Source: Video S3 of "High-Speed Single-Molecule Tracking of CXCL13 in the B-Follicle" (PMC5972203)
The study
The authors build a high-speed fluorescence microscope and tracking software to measure how single dye-labelled proteins move, in solutions, collagen gel and mouse lymph node sections. Their main interest is two chemokines, CXCL13 and CCL19.

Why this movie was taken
It is a test on a well-characterised non-chemokine protein. There are no cells: the sample is bovine serum albumin (BSA) carrying the far-red dye Alexa Fluor 647 (3 to 6 dyes per protein, by the supplier's specification) in 10% Ficoll 400, a polysaccharide solution 5.6 times more viscous than buffer. Red is presumably the dye signal in false colour; white lines are tracks drawn by the software. Single panel, narrow camera strip, narrow laser field about 12 µm wide. The clip starts after 350 ms of imaging and is slowed 100×; its printed clock runs 0 to 99 ms, about 0.65 ms per frame. Scale bar 1 µm. The caption says the same data appear in "video 3", probably meaning Video S2, the version without tracks.

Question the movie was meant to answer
Can single BSA molecules be followed from frame to frame in this solution, and how do they move?

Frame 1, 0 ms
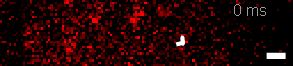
Single bovine serum albumin molecules are drifting by Brownian motion through a Ficoll solution, with no cells, receptors or motors to steer them. Albumin is a compact, roughly 66 kDa blood protein that carries fatty acids and other ligands. Here it serves as a test particle, visible only through its few Alexa Fluor 647 dyes. In water it is known to diffuse at about 60 µm²/s. If the 5.6-fold higher viscosity slows it proportionally, I expect about 10 µm²/s, or some 0.15-0.2 µm per 0.65 ms frame. That should be short enough to link one position to the next, until the molecule leaves the focal plane or its dyes bleach. The experiment asks whether such links hold and whether the paths look like free diffusion.

At this moment, a few clusters of brighter pixels in the illuminated strip are probably labelled albumins, while the scattered single pixels are more likely photon and camera noise. Only one molecule carries a track, a bent path about half a micrometre across, which fits a few random steps but is too short to establish the type of motion. Imaging has already run for 350 ms, so some dyes have probably bleached, although fresh molecules can diffuse in.

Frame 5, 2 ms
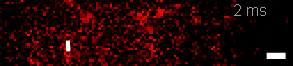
The albumin molecules keep diffusing independently, and each is held by the software only for a moment. The bent track is gone by 1 ms, and two short tracks have come and gone by now, so links survive only a frame or so. A molecule probably drops out when too few photons are collected above noise, or when it leaves the focal plane.

A bright cluster in the upper part of the beam is the best candidate for a single albumin: it stays within roughly 0.2 µm for three frames, about 1.3 ms, compatible with the 0.23 µm expected at 10 µm²/s. Its track is already missing while the cluster persists, so lost tracks need not mean bleached molecules.

The new straight track, about 0.4 µm long, would be improbably large as one step. It lies on a weak signal that has stayed in one place since 0 ms, so poor localisation of a nearly stationary protein, or noise, is a likelier source than a real jump.

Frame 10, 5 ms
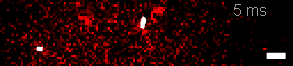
One albumin has now been followed through about five successive steps, roughly 3 ms, so links can outlast the one or two frames I noted earlier. Its track lengthens at nearly every frame to a net displacement of about 0.3 µm, while bright signal stays around its advancing end. Free diffusion at 10 µm²/s predicts about 0.36 µm over this time, so ordinary thermal motion is sufficient.

The steps mostly point the same way, but so few could easily align by chance. A neighbouring cluster, probably another albumin, stays within about 0.2 µm, so the two show no common drift; but a slow or stuck neighbour would also look like this, and would reveal little about flow. It dims and then returns brighter, which could reflect dye blinking, movement in depth, or replacement by another molecule; the software never tracks it.

The short new track at the beam's edge is too brief to judge. Long tracks probably favour bright, slower molecules, so this one may not represent all albumins.

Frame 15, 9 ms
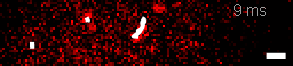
The same albumin is still being followed, now through about ten steps (some 6 ms), so linking can work well beyond a few frames. Its path bends and lengthens unevenly: it hardly advances at first, then makes two larger moves of roughly 0.25-0.3 µm, each followed by a smaller one, with bright signal usually near the leading end. Irregular steps like these fit random thermal kicks.

Net displacement is about 1.0 µm, against roughly 0.5 µm expected at 10 µm²/s. Free diffusion would exceed this in only about two percent of cases, so my estimate may be low, or this is simply an unusually straight walk.

The untracked neighbour has stayed within about 0.25 µm since 1 ms. That is too still for free albumin at this rate; it is probably an aggregate or held for a while, perhaps at the glass, so it cannot tell us whether the liquid flows. Another probable albumin is tracked, dropped and tracked again in nearly the same place as its signal varies, supporting photon-limited detection. The beam-edge track vanished; a new fragment nearby may be noise.

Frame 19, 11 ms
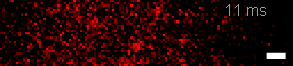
The same albumin takes three more steps before the software drops it, giving about 13 steps over 8 ms. It shifts slightly, jumps about 0.5 µm while turning, barely moves, then loses its track. A compact bright cluster, probably the same protein, is still present about 0.3 µm from the last position, so bleaching is unlikely to have ended the track.

A 0.5 µm step is very unlikely at 10 µm²/s. Signal at the tip is weak just then and seems to move only 0.3-0.4 µm, so poor localisation probably exaggerated it. Net displacement is now roughly 1.5 µm against 0.6 µm expected, weakening my claim that ordinary diffusion at that rate suffices. Albumin could also diffuse faster than bulk viscosity predicts, as is known for small probes in some polymer solutions.

Not all the labelled protein moves like this. The untracked neighbour still stays within about 0.25 µm, and three fainter spots have kept the same position since 0 ms, as molecules stuck to the glass would. Another probable albumin loses its track while signal lingers nearby, and a bright one at the strip's lower edge appears for two frames untracked, then probably leaves.

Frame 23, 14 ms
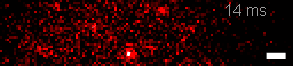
The albumin whose track ended at 11 ms probably keeps diffusing and is picked up again at 14 ms, supporting the view that bleaching did not end that track. Its signal moves from one frame to the next in steps of about 0.15-0.25 µm, giving a net displacement near 0.5 µm in 2.6 ms. Free diffusion at 10 µm²/s predicts about 0.3 µm, so this is large but plausible, and no step resembles the suspect 0.5 µm jump.

The signal is compact at first, spreads and weakens around 13 ms, then becomes compact and bright again. The protein may have moved out of focus and back, though a second albumin near the strip's lower edge could have overlapped or replaced it. Yet the software also misses it at 12 ms, when it is clear, so detection is not set by brightness alone.

Two other probable albumins gain only tiny tracks, one lasting a single frame. Several clusters stay within about 0.25 µm, as slow or immobile protein would, while the tracked one travels on.

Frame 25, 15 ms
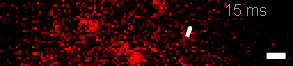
The albumin picked up again at 14 ms probably takes two more ordinary thermal steps, of about 0.25 and 0.2 µm, for a net shift near 0.3 µm in 1.3 ms; free diffusion at 10 µm²/s predicts 0.23 µm. Its signal stays compact and strong, yet the software has already dropped it. It now lies within about half a micrometre of the strip's lower edge, so tracking may fail there for want of surrounding pixels. Too few photons cannot be the reason, which further weakens my earlier emphasis on photon-limited detection.

A second cluster, perhaps another albumin entering focus, appears about 0.8 µm away. Conversely, the only surviving track sits on weak signal and lengthens to about 0.4 µm, an improbable single step at that rate, so poor localisation or a false link is likely. Another track lasts one frame.

A probable albumin near the opposite edge shifts the other way, again arguing against shared flow.

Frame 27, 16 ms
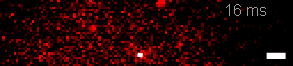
The bright albumin keeps diffusing and the software picks it up again. The protein takes one step of about 0.2 µm away from the strip's lower edge, then one nearer 0.1 µm, a net shift of about 0.3 µm in 1.3 ms against 0.23 µm expected at 10 µm²/s. Its track returns once it lies some 0.6 µm inside the edge, even though its visible signal is now more diffuse. This supports my guess that tracking fails near the edge. So does another probable albumin at the opposite edge, which becomes compact and bright, barely moves, and stays untracked.

The second albumin beside it also shifts about 0.25 µm in a similar direction, then fades, perhaps out of focus. Shared flow is still unlikely, because the doubtful track farther along the beam extends the opposite way. That track adds an ordinary step but ends on weak signal, so it remains doubtful. Another probable albumin is tracked for one frame and then fades.

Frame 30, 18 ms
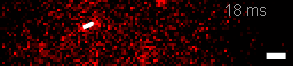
One albumin probably drifts out of focus while another comes within the software's reach, so the set of molecules it can follow turns over within 2 ms. Near the lower edge, the tracked protein shifts only about 0.1 µm while its signal becomes stronger, then loses its track as the signal turns faint and diffuse. That spread suggests movement in depth, but bleaching of some dyes could contribute.

Farther along the beam, a small cluster broadens into two patches, and a track starts between them, then lengthens to about 0.5 µm. The last step is probably 0.3-0.4 µm, large for 10 µm²/s. Two overlapping albumins, or poor localisation of one blurred albumin, would explain it as well as a real thermal jump.

The bright albumin at the upper edge stays within about 0.1 µm along the strip, where free diffusion predicts some 0.2 µm. It may be an aggregate or stuck, though the edge hides part of its motion. It remains untracked while bright, consistent with an edge limit.

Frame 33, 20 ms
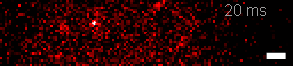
One albumin is probably being picked up again near the end of the last track, but it now hardly moves. The longer track is gone by 19 ms, leaving a compact cluster at its far end and a dimmer, broader patch near its start. Seeing both at once favours two albumins, so the earlier 0.3-0.4 µm step was more likely a false link than a thermal jump. The new track stays within about 0.1 µm over 1.3 ms, against 0.23 µm expected. That could be chance, but compact signal has sat at nearly this point since 19 ms, so this protein may be slow or briefly held.

The bright albumin at the upper edge now shifts about 0.25 µm in 2 ms, partly inward, close to the 0.28 µm predicted. My suggestion that it was stuck now looks less likely. It is still untracked near the edge.

Toward the far side of the beam, clusters appear 0.6-0.9 µm apart in successive frames, too far to be confidently called one albumin. The diffuse lower-edge signal no longer stands out.

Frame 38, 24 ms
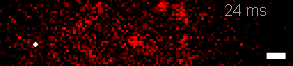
Several albumins diffuse into focus over these 3-4 ms, but the software misses the clearest of them. One protein appears well inside the lower edge by 23 ms, then becomes broader and stronger while moving less than 0.1 µm. Another emerges near the upper edge and shifts by about 0.1-0.25 µm per frame, in line with the thermal steps expected. Both are untracked at some 0.6-1.3 µm from an edge, so my edge limit cannot be the whole explanation; linking or shape criteria may matter.

The tracked albumin stays almost fixed until 22 ms. Its signal spreads at times but remains within about 0.2 µm of one point for some 3 ms, so the protein itself seems slow or confined, and the marker is not merely lagging behind it. It then remains untracked for two frames and fades into diffuse signal, perhaps leaving focus.

The older upper-edge albumin wanders about 0.5 µm, then returns roughly 0.35 µm, as random motion allows. The new beam-edge track rests on weak signal and may be noise.

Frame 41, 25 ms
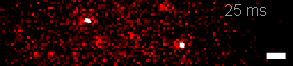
The software now catches up with two albumins it had missed, as these proteins make small thermal steps. The protein inside the lower edge is tracked for two frames, shifting about 0.1 µm and folding back on itself; free diffusion at 10 µm²/s gives a step that short roughly a third of the time. It then loses its track as its signal weakens and spreads, perhaps on leaving focus. The upper albumin is held for one frame about 0.6 µm from the edge, then fades.

Two other probable albumins pick up tracks near signal already faintly present and hardly move. One lies some 1.8 µm from the lost upper track, so it is a different molecule. It is about 0.2 µm from a faint spot that has kept its place since 0 ms, but is clearly brighter, so a second protein has probably arrived beside a fixed one.

The compact albumin about 0.3 µm from the upper edge stays untracked for 2 ms, supporting exclusion only at the extreme margin. The beam-edge track vanished after one frame, as noise would.

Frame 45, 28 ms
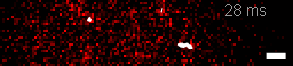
One albumin now takes a longer random walk, tracked through four more frames. It first hesitates or doubles back, then moves mostly one way and finishes with a short turned step. The signal stays beside the advancing end and net displacement is about 0.5 µm in 2.6 ms, against 0.32 µm expected; free diffusion would exceed that about one time in ten. It moves clear of the fixed spot beside which it appeared, so it is a separate, mobile protein.

Another fixed spot, lit at one point in the lower half since 0 ms and never tracked, goes dark between 27 and 28 ms. So abrupt a loss without any displacement fits the bleaching of a last dye on immobile protein, though detachment is possible.

The other tracked albumin fades for a frame, reappears as a diffuse patch, and is picked up within about 0.1 µm of its old position. A brief loss of focus or dye blinking would fit, though a replacement cannot be excluded.

Near the upper edge, one cluster persists within about 0.3 µm while a second signal shows briefly closer to the edge. Tracking begins only when the inner one is about 0.5 µm inside, consistent with a narrow excluded margin.

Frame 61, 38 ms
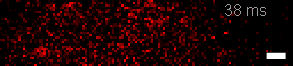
Albumin molecules keep wandering through the focal layer, but the software holds few of them: it draws no track at 30, 33, 37 or 38 ms, although clusters persist. The albumin followed at 28 ms is probably tracked again for three frames at 31-32 ms, since its signal lingers nearby in between. This track spans roughly 0.5 µm, long but plausible over its few steps. By 33 ms only diffuse signal remains there, perhaps because the protein left focus.

Near the upper edge, a cluster is present in almost every frame from 30 to 37 ms and stays within about 0.4 µm, so it is probably one particle. It spreads less than free diffusion at 10 µm²/s would allow in all but rare cases, so it may be an oligomer or briefly held. It gains a brief track at 35 ms, about 0.55 µm inside, yet is untracked and bright at 37 ms in nearly the same place, so my excluded margin cannot explain that miss.

Another probable albumin, toward the lower edge, shifts about 0.25 µm between 37 and 38 ms, an ordinary thermal displacement, and becomes compact but stays untracked. Overall signal is roughly a fifth lower than in the first 20 ms, as bleaching would cause, but missing tracks do not mean the dyes have run out.

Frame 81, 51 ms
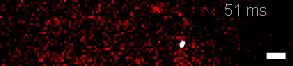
One albumin is probably followed for about nine frame-to-frame steps between 40 and 46 ms, the longest link since the 13-step walk. Its path first runs mainly one way, reaching about 0.8 µm from its start by 43 ms, then folds back and stays within roughly 0.25 µm. Thermal motion keeps no memory of direction, so such a turn is expected. Net displacement ends near 0.7 µm, against 0.48 µm predicted at 10 µm²/s: again long, but plausible for chance. However, a second, fainter cluster already lay near the far end of the path at 39-41 ms, so the link may have passed from one albumin to another.

By 47 ms that track is gone, but an unusually strong, compact cluster lies about 0.4 µm from the last signal, with a new short track. The same protein coming into better focus would fit, as would two overlapping albumins, a more heavily dyed one or a small aggregate. Tracking about 0.5 µm from the upper edge fits only a narrow excluded margin.

At 50 ms only faint signal remains there; the cluster back nearby at 51 ms could be its return or a replacement. The newest track lies within about 0.25 µm of a spot that has stayed lit in one place since 0 ms, so it probably marks immobile protein.

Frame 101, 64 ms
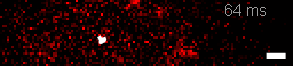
One albumin probably wanders through the middle of the illuminated layer, mostly unseen by the software. Its signal can be followed through nearly every frame from 58 to 63 ms, when a lasting track begins, and it shifts about 0.5 µm in that time, as 10 µm²/s predicts. Signal some 0.5 µm away at 56 ms may be the same protein, though that is less certain. By 64 ms the track is folded into a small knot, as short, randomly turned thermal steps produce.

Elsewhere, a spot in the lower half that strengthens by 54 ms stays at one point to within about 0.1 µm and gains brief tracks at 54 and 59-61 ms. A labelled albumin has probably stuck there, perhaps to the glass, so these tracks report immobility rather than diffusion. The tracks at 51 and 56 ms lie at separate sites and need not be the same molecule.

Farther along the beam, another probable albumin stays within about 0.25 µm from 59 to 62 ms, then shifts and merges into a broad patch, untracked throughout.

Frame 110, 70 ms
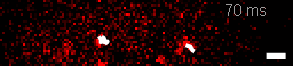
One albumin has been held almost in place since 63 ms, for about twelve steps, and that no longer looks like free diffusion. Its knot grows only slightly to one side and its signal stays within about 0.4 µm. A molecule diffusing at 10 µm²/s should shift about 0.55 µm in this time and would very rarely stay so confined, so my reading at 64 ms of ordinary thermal steps is weakened. The signal that led into this hover moved normally from 58 to 63 ms, so brief sticking or local confinement fits better than a permanently slow aggregate.

Farther along the beam, another probable albumin is tracked at 66 ms and then lost. At 67 ms compact signal lies about 0.6 µm away, too far for one ordinary step, so a different albumin has probably come into view. It moves back about 0.5 µm by 69 ms, gains a track, and advances a further 0.4 µm by 70 ms, with signal at its tip: a long but plausible move over two steps. Hovering and wandering protein thus coexist a few micrometres apart.

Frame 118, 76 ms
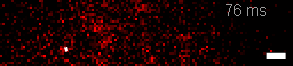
One albumin is now followed for about ten steps, from 68 to 75 ms, and it moves as free diffusion predicts. Its advancing end nearly stalls between 70 and 73 ms, then turns back and moves about 0.3 µm. Net displacement since 68 ms is about 0.5 µm, matching the 0.5 µm expected at 10 µm²/s. By 76 ms its signal has faded, through focus loss or possibly bleaching.

The hovering particle loses its track after 72 ms, having been linked for some 14 steps, the longest so far. Its signal then leaves in frame-to-frame moves of no more than about 0.4 µm and is tracked again from 74 ms, so it is probably the same protein and was not firmly stuck. It covers about 1 µm between 72 and 75 ms, against 0.36 µm expected, which is fast; a replacement is still possible.

A spot that has kept its place toward the other side of the beam since 0 ms brightens and gains brief tracks at 71-72 and 76 ms, again marking immobile protein. Another probable albumin wanders about 0.3 µm along the lower edge from 70 to 73 ms, bright yet untracked, supporting a narrow excluded margin.

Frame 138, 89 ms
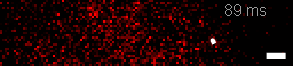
One albumin probably stays in focus near the lower edge, where signal was already wandering at 70 ms, for a further 8 ms, a plausible stay in a layer roughly a micrometre deep. Its cluster shifts about 0.6 µm between 76 and 84 ms, matching the 0.57 µm expected, then disperses. The software never tracks it. At 82 ms it is compact and about half a micrometre inside, so it lies about at the limit of my excluded margin.

Another albumin's signal, already present at 78 ms, carries a folded track by 80 ms and is gone from that place by 82 ms. The next track starts about 1.6 µm away, so it is almost certainly a different protein. By 86-88 ms new signal moves some 0.45 µm toward the lower edge, approaching the place where protein seemed stuck at 54 ms.

Toward the upper edge, signal recurs within about 1 µm from 80 to 89 ms, perhaps the albumin that had hovered, though one shift of 0.6 µm between frames suggests more than one molecule. The fixed spot that brightened at 71-72 ms drops to background within one frame near 85 ms, as bleaching would do. The small track at the dim beam edge rests on weak signal, but signal has recurred there since 84 ms, so it is probably a real particle.

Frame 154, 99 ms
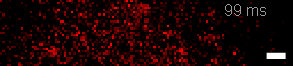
One labelled albumin has probably come to rest as the clip ends. The signal that was moving toward the lower edge at 86-88 ms reaches one point and stays there to within about 0.05 µm from 89 to 99 ms, where free diffusion at 10 µm²/s predicts a shift of about 0.6 µm. Adsorption to the glass would explain this. It is the most compact and persistent signal in the field, yet it carries a track only at 89-90 ms. At 97 ms it and other compact clusters are present at once without a track, so detection is failing rather than the supply of dye-labelled molecules.

The beam-edge track I first called doubtful gains more support: it lengthens to about 0.4 µm by 92 ms, a new one appears within 0.3 µm at 96 ms, and signal averaged over the interval stays in one place. A slow or immobile particle, poorly located in the dim beam, is likelier than noise.

Near the upper edge, signal shifts about 1.2 µm from 94 to 99 ms, against roughly 0.45 µm expected, so successive molecules are likelier than one.

Overall, the clip shows that some albumins can be linked for about ten steps with irregular turns and no shared drift, as in free diffusion, while others hardly move. Broken and selective links leave the rate unsettled.

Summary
Labelled albumin in this Ficoll solution behaves in at least two ways: some molecules wander by thermal collisions, while others hardly move. There are no cells, receptors or motors to steer them. One wandering albumin was followed for about 13 steps from 3 to 11 ms, and its signal continues to about 17 ms. Another path ran from 40 to 46 ms, though two albumins may have met along it, and a third was linked for about ten steps from 68 to 75 ms. One particle moved normally, hovered within about 0.4 µm from 63 to 72 ms, then probably moved off. Several spots stayed at one point: one from 0 to 28 ms and another, with fluctuating signal, from 0 to 85 ms, each then going dark within a frame as a bleaching dye would, and one from 89 to 99 ms, after signal had moved to that place. Overall signal fell by about a quarter in the first 40 ms and then levelled off. Clusters often persisted untracked, as at 24 and 97 ms, and none was tracked within about 0.5 µm of the strip's long edges.

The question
Partly. Some albumins can be followed from frame to frame: the walks at 3-11 and 68-75 ms are the best evidence. Most links last only one to three frames, clear clusters are missed (24 and 97 ms), and some steps are doubtful, notably the 0.5 µm jump near 10 ms and the likely false link at 18-20 ms. The mobile molecules turn irregularly and go in different directions, as free diffusion without shared flow would have them. Their apparent rates, roughly 17-38 µm²/s in six selected stretches, lie above the 10 µm²/s I estimated from bulk viscosity, but such short paths are imprecise: simulated walks at 10 µm²/s returned 6-19 µm²/s. Other signals were clearly slower: the upper neighbour (1-15 ms), a cluster at 30-37 ms and the hovering particle are very unlikely at 10 µm²/s. Some drawn tracks lie on immobile spots. So the tracks cannot be pooled into one rate without separating mobile from immobile protein.

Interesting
1. Several mobile albumins travelled farther than bulk viscosity predicts (3-17, 25-31, 39-48 ms). In polymer solutions the viscosity a probe feels depends on its size, reaching the bulk value only when it exceeds the polymer coil (PMC8159165), and albumin in polyethylene glycol also departs from the bulk-viscosity prediction (PMC10342652). Albumin is smaller than Ficoll 400, so a lower local viscosity is possible. Low confidence, since false links, overlap or chance would also lengthen paths. Fluorescence correlation spectroscopy of albumin and larger beads, in Ficoll and in glycerol of equal viscosity, would test this.

2. Immobile spots and temporary hovering suggest that albumin sticks, probably to the glass. Immobility is fairly certain, its cause is not: the movie does not show where the glass lies. Adsorption to cover glass is a known problem in single-molecule work (PMC9650645). The spots are point-like and come and go, so a camera fault is unlikely. Imaging deeper, passivated glass, purified monomer and a dye-free control would separate surface sticking, oligomers and contamination.

3. Signals differ in strength and fade and return nearby (unusually strong at 47 ms, faint at 50 ms). Unequal dye number, overlap of two molecules, blinking or movement in depth could contribute. Variation is fairly certain, its cause is not. Counting bleaching steps on the immobile spots and comparing singly labelled protein would help.

